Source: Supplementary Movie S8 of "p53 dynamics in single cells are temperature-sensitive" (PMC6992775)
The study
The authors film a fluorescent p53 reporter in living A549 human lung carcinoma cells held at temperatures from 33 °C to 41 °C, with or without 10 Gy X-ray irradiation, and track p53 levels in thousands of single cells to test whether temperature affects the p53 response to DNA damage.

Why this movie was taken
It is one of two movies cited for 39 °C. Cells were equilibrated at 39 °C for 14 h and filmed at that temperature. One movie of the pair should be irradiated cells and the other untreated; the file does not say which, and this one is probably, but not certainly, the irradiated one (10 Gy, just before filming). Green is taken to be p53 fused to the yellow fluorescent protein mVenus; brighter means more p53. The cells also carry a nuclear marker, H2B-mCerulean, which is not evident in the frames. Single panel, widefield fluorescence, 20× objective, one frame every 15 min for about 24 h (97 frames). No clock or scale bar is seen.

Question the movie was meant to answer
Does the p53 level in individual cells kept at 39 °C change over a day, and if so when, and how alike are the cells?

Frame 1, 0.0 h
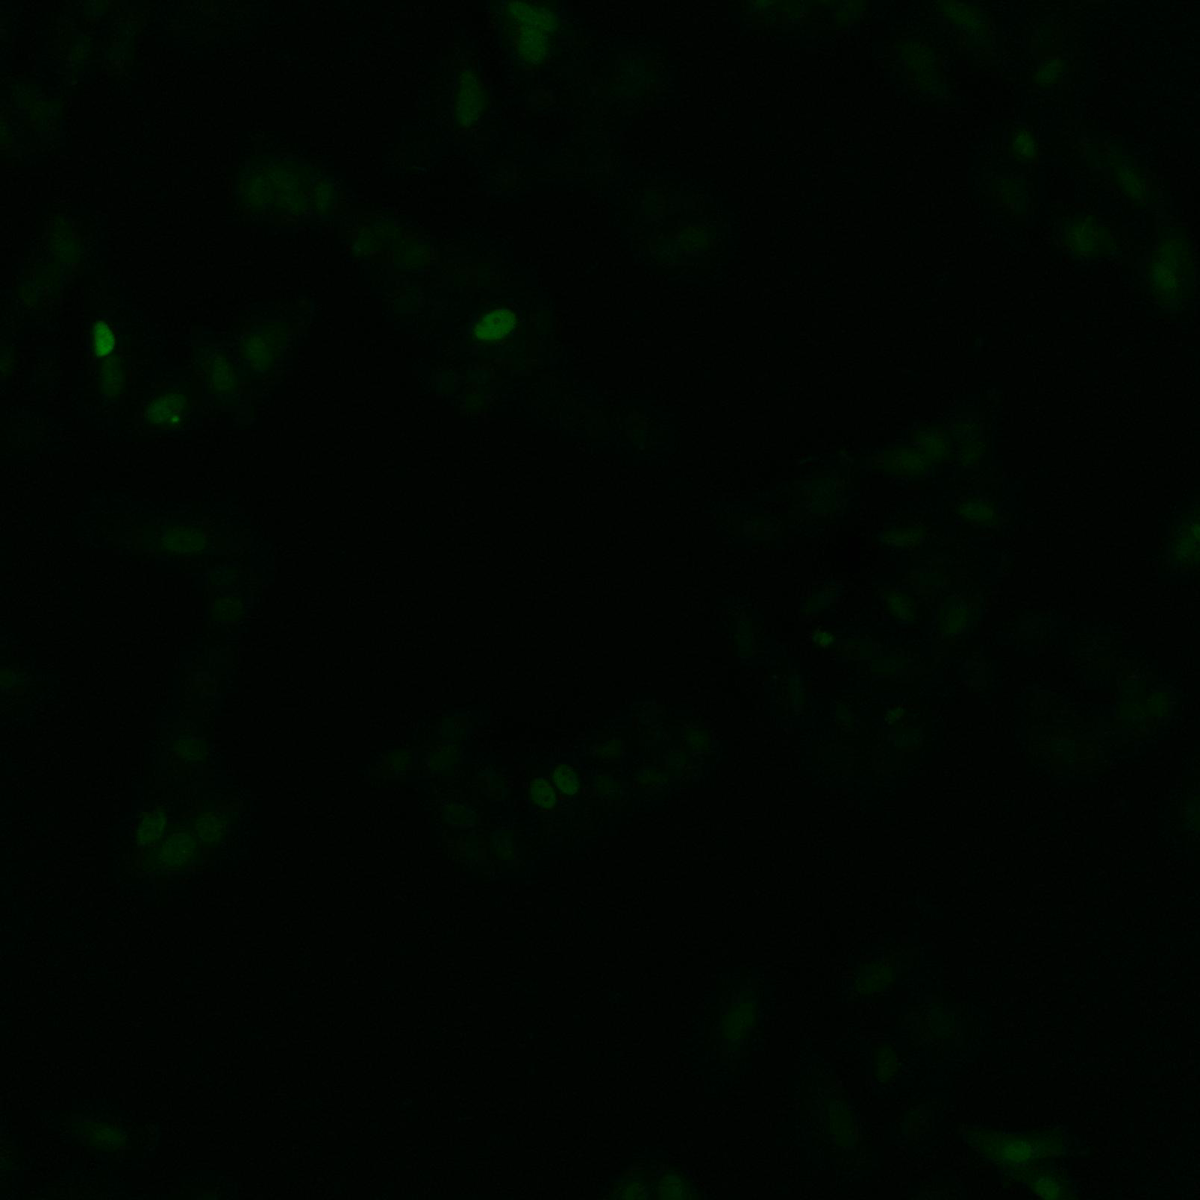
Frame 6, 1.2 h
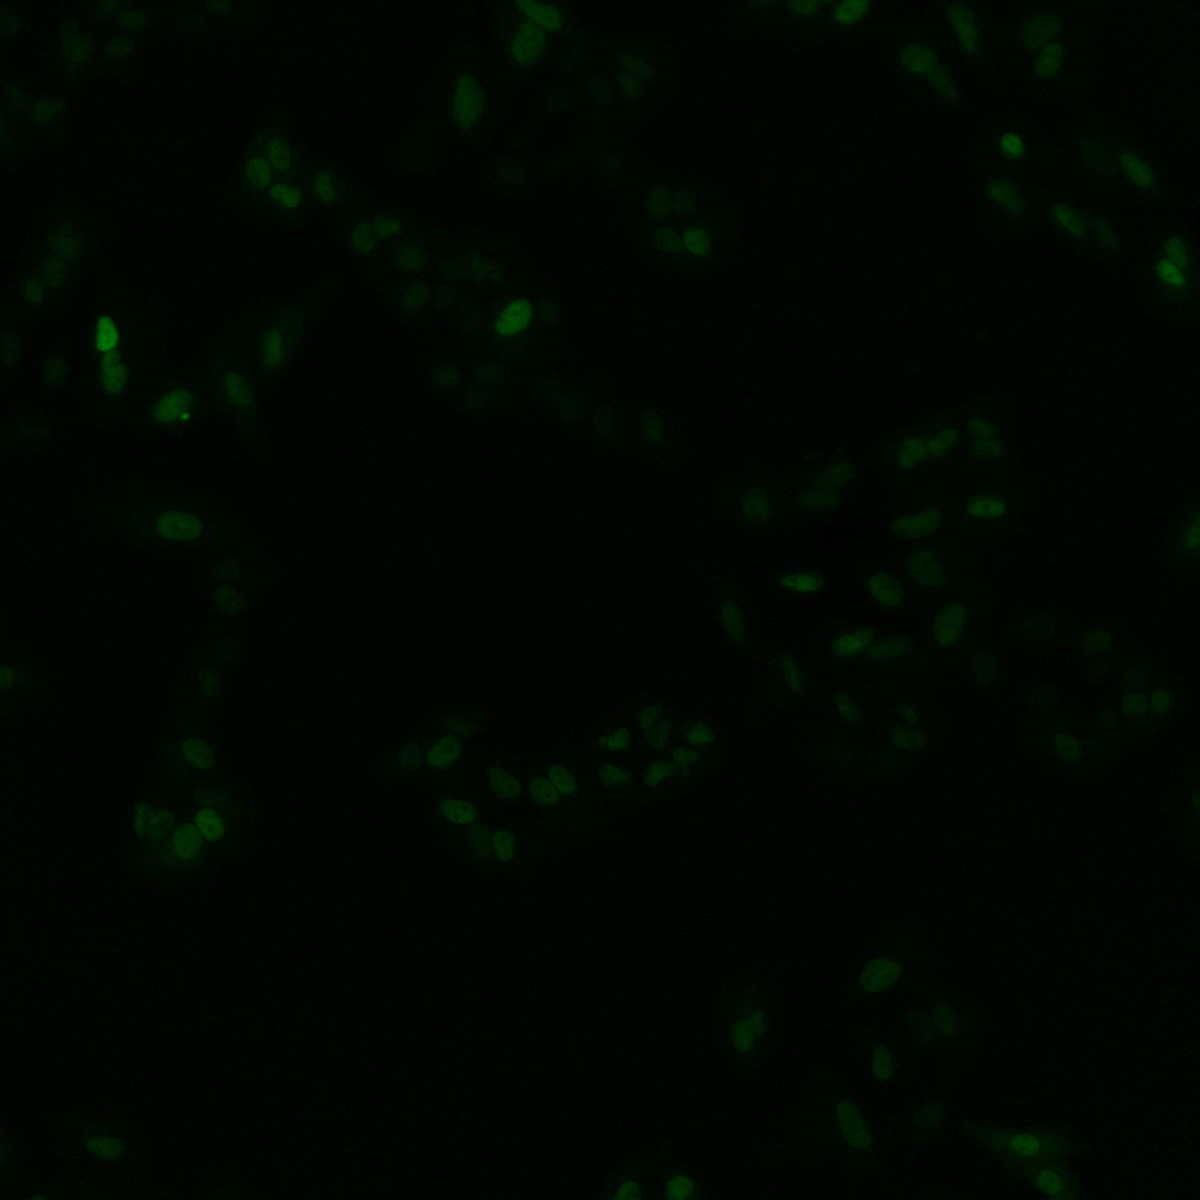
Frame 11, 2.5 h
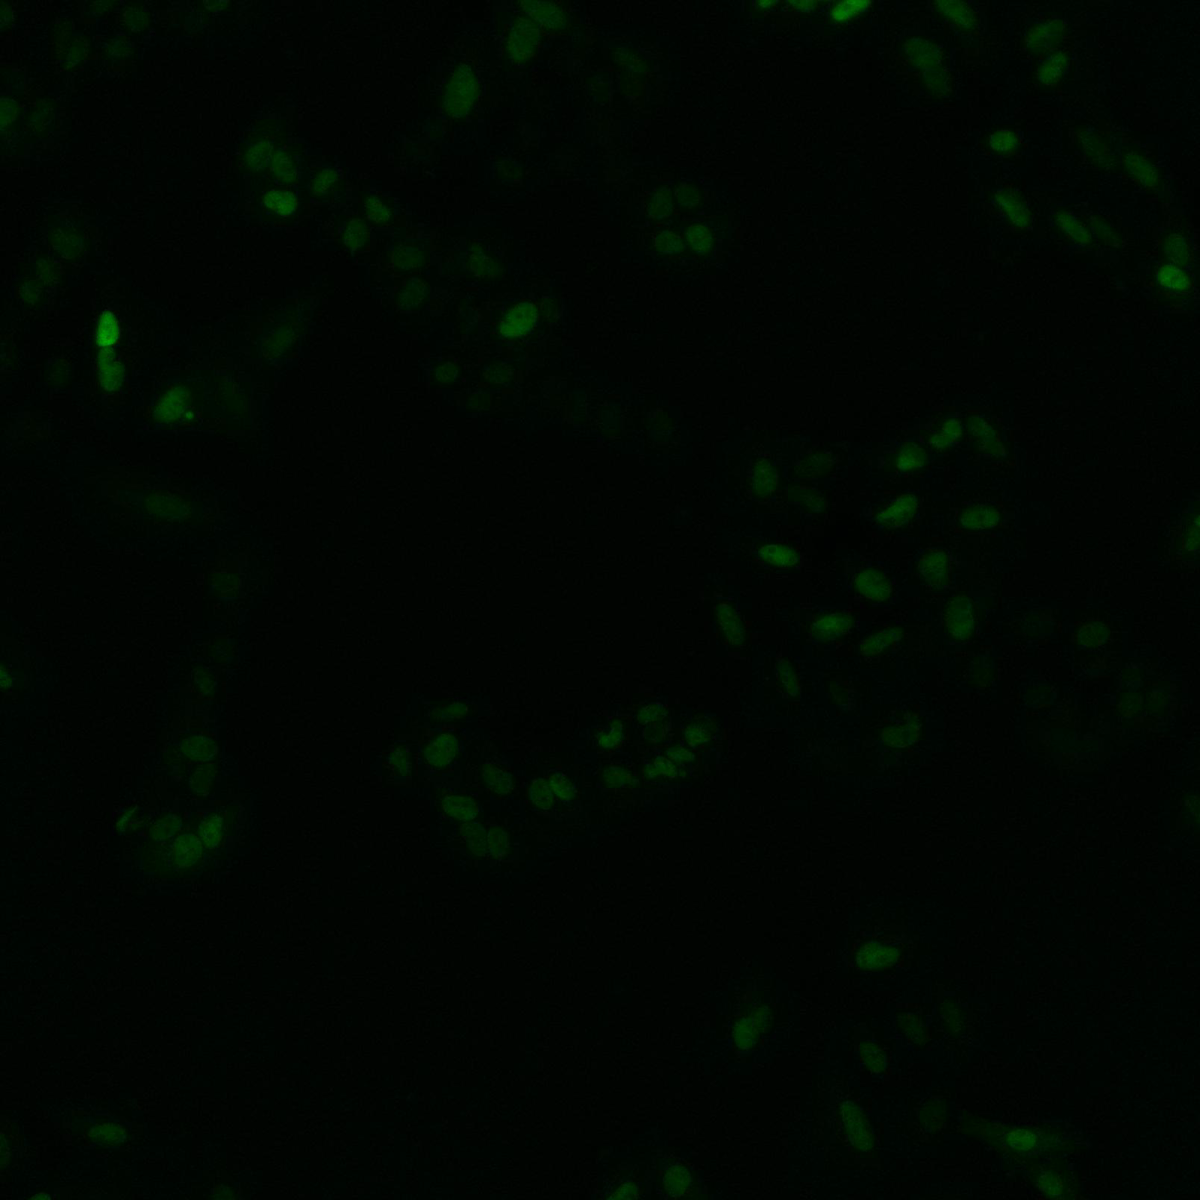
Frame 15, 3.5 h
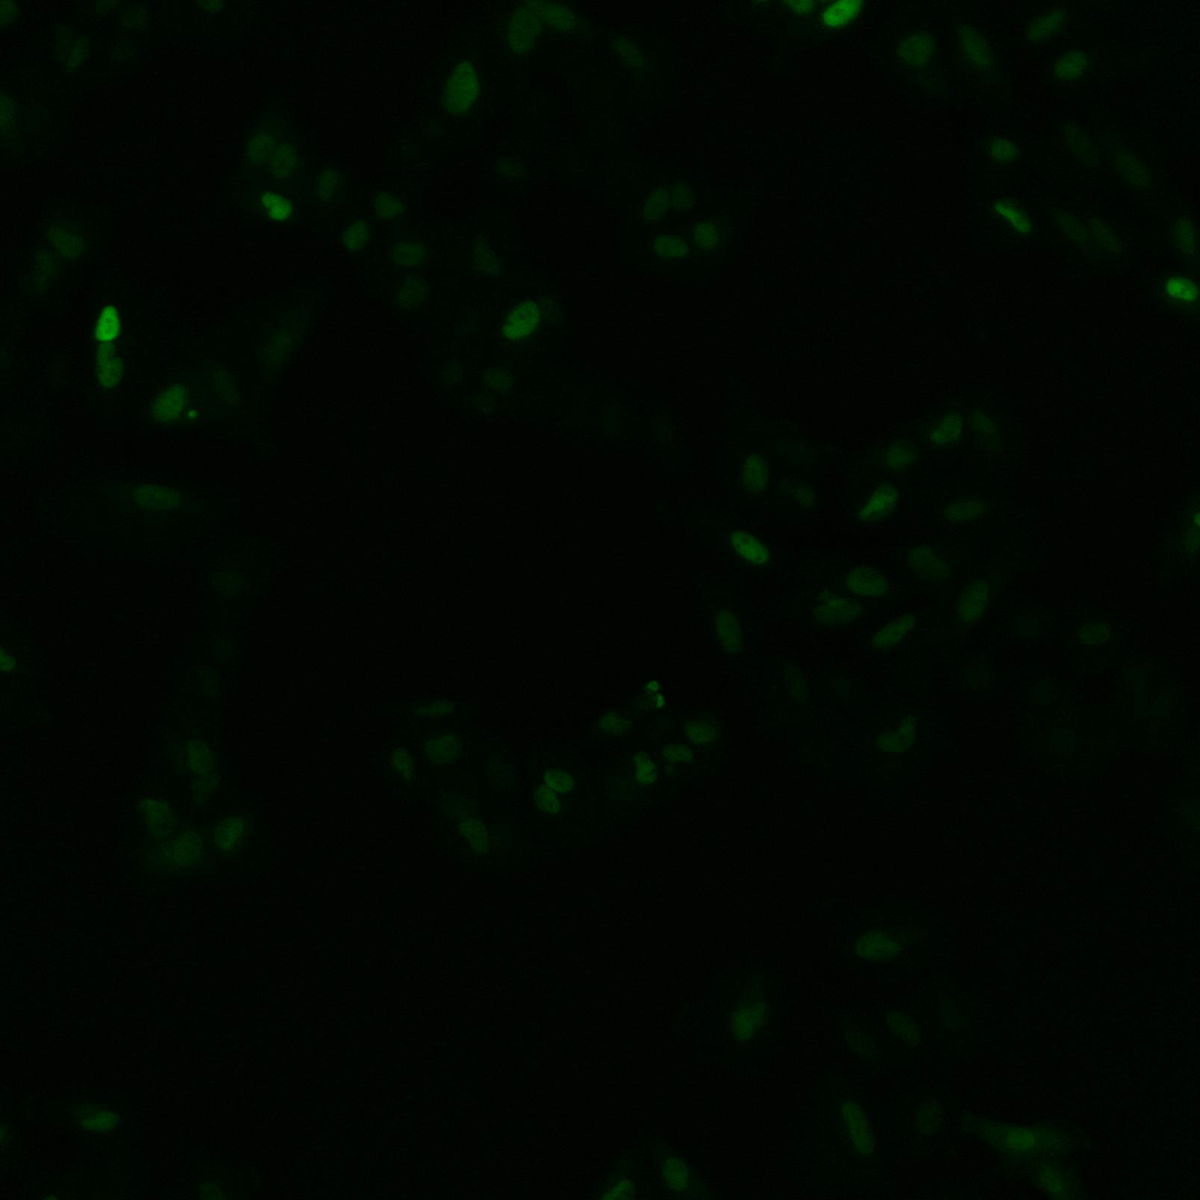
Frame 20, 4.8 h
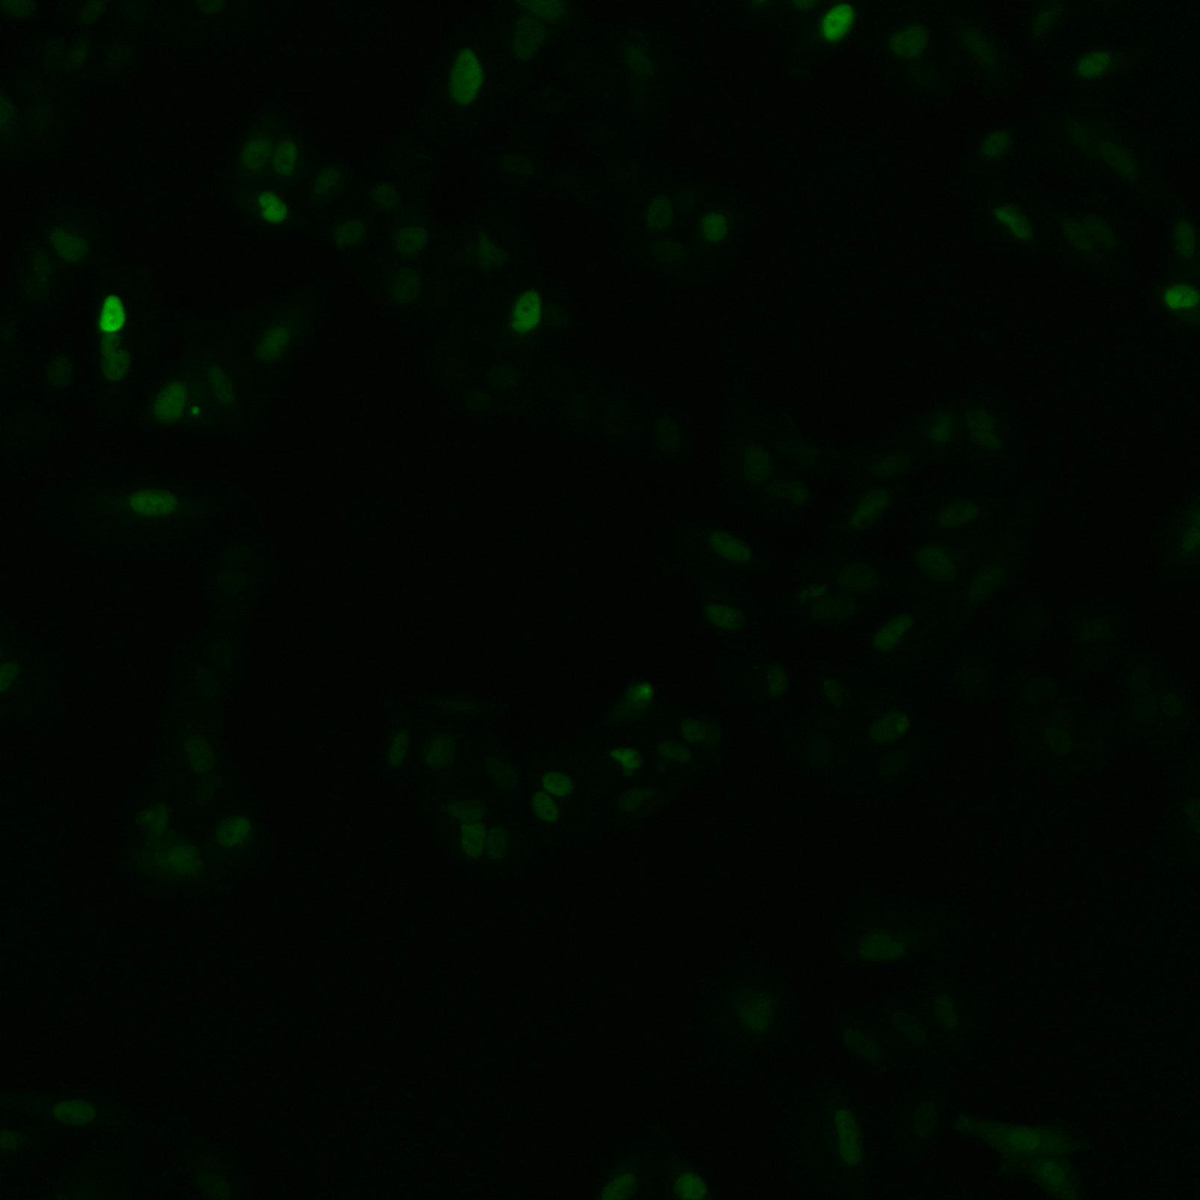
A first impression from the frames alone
Cells with lobed or paired nuclei keep or gain p53 while the population clears it. Seen: after about 9 h most nuclei fade toward their starting level, but several of the nuclei still distinct are lobed, indented or paired. The brightest cell's neighbour climbs slowly until about 20 h as its nucleus becomes more indented. The lower-central body stays visible all day. The pair below the large island stays distinct to about 13 h, then fades. Established: besides ATM, p53 can be stabilised when extra centrosomes activate the PIDDosome and caspase-2 cleaves MDM2. Inference: cells with failed cytokinesis or abnormal ploidy may hold p53 through this second route, giving a sustained course instead of pulses. Compact lobed nuclei also look brighter in widefield, and there are few examples.

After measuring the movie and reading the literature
Late p53 shows no general nuclear-shape link
Two of three odd-shaped objects picked out in this lung-cancer-cell movie do stay bright for p53 late in the day, but smooth oval nuclei do so too, and among 302 nuclei followed in six movies (102 of them with lobed or touching outlines) no movie showed odd-shaped nuclei keeping more p53.

The decisive tests for the proposed cause, DNA content, centrosomes, lineage and loss of PIDD1 or caspase-2, cannot be run on these files. What can be tested is whether odd nuclear shape goes with late p53. In general it does not.

Two of the three named objects stay bright. The brightest cell's neighbour pulses at 2 h, dips, then makes a long second wave peaking at 16-19 h; its notch is present by 1.2 h and does not deepen. The 'multilobed body' is two ovoid nuclei that overlap later; it holds its total p53 to 24 h, and its late brightening is compaction. The third, the dumbbell pair, pulses at about 2.5 h and 10 h and clears by 20 h, as smooth ovals elsewhere also pulse. Smooth ovals show large or long courses too.

I fixed each nucleus's outline at the early pulse and followed it to about 14 h. Across six movies 302 nuclei were tracked, 102 with lobed or touching outlines, and 0 of 6 movies showed more late p53 in the lobed group. In S8 the medians were 11.96 (12 lobed) and 11.93 (45 smooth). A planted two-fold excess is detected in S8, S6 and S4 but not in S2, and S5 and S7 are too small to count for much. In S2 lobed nuclei were dimmer.

Some measurements go the other way. By eye, unblinded, the single brightest tracked late object is lobed, paired or touching in 5 of 6 movies, and in S6 the five brightest objects at frame 61 all look odd. Solidity misses some of these pairs. Top-three, top-five and top-eight counts do not reach significance in any movie. So a rare extreme subset remains possible, and these objects explain why the impression forms so easily.

The best account is ordinary heterogeneity with memorable examples. The paper plots it for 39 °C, including a longer, more spread second pulse in Fig. 3E, without sorting cells by nuclear shape in anything opened. The PIDDosome route is established in A549 after forced cytokinesis failure; here it is untested, and bright S6 pairs with unequal nuclei look more like two cells (inference).

Limits: shape came from the p53 channel, touching cells can count as lobed, about half of lobed starts were lost, and the irradiated labels are inferred.

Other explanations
(a) Failed cytokinesis or extra centrosomes through PIDDosome-caspase-2, untested here. For: shown in A549 after forced cytokinesis failure; the island pair holds a level, an equal-brightness S5 pair stays bright to 24 h, and the extreme-tail counts above. Against: no general shape link; the dumbbell clears; in S6 pairs the two nuclei differ in brightness, which suggests two cells (inference). About 10%.
(b) Sister or neighbouring cells share a high reporter level or damage load, so bright cells sit in pairs. For: paired bright cells in S5, S6, S8. Against: touching nuclei not enriched among the brightest tenth in S8 or S6; lineage unseen. About 12%.
(c) Compaction: rounder or condensed nuclei look brighter in widefield. For: the island pair's late mean and perhaps the condensed S4 object. Against: integrated signal of the neighbour and the dumbbell rises about 3-fold. About 6% as the whole account.
(d) Spill-over from the brightest cell into its neighbour. Against: after 9 h the neighbour rises while the bright cell is flat or falling, and a dark seam divides them late. Under 2%.

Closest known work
Nearest, opened: PMC5287111 (passages). A549 cells forced to fail cytokinesis cleave MDM2 through caspase-2 and the PIDDosome and accumulate p53, separately from the DNA-damage kinases. Same line and proposed mechanism; differs in forced failure, blots, no irradiated single-cell movie in the passages read. What would be left as new is a link to nuclear shape after irradiation, and that is what failed here.
PMC6992775 (source, opened): same cells; heterogeneity plotted, no shape axis.
PMC10673849 (passages): single-cell p53 heterogeneity tied to damage and proliferation; no nuclear-shape test in the passages returned.
PMC3702437 (abstract only): strong damage turns pulses into a monotonic rise in single cells.
PMC554097 (abstract only): argues against a checkpoint for tetraploidy or cytokinesis failure.
PMC13147676 (abstract only): spontaneous binucleate mouse fibroblasts activate p53.

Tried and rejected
Per-frame solidity against brightness was mostly positive (bright nuclei look smoother), but dim nuclei have ragged masks, so it was discarded as biased. At later frames the brightest eighth holds more low-solidity objects (S8 frame 73: 0.44 against 0.29; S6 frame 73: 0.40 against 0.14): this goes against my reading, but counts are small and selection is on brightness. Counting lost tracks as zero makes lobed nuclei look dimmer (S8 p=0.034, S2 p=0.018); not used as evidence, because mask loss can cause it. In S8 the late/early integrated ratio was lower for lobed (0.61 against 0.95, p=0.08), also not relied on. First tracker merged the brightest cell with its neighbour after 9 h and island_left before 7 h; those values are unused. First segmentation run returned nothing.

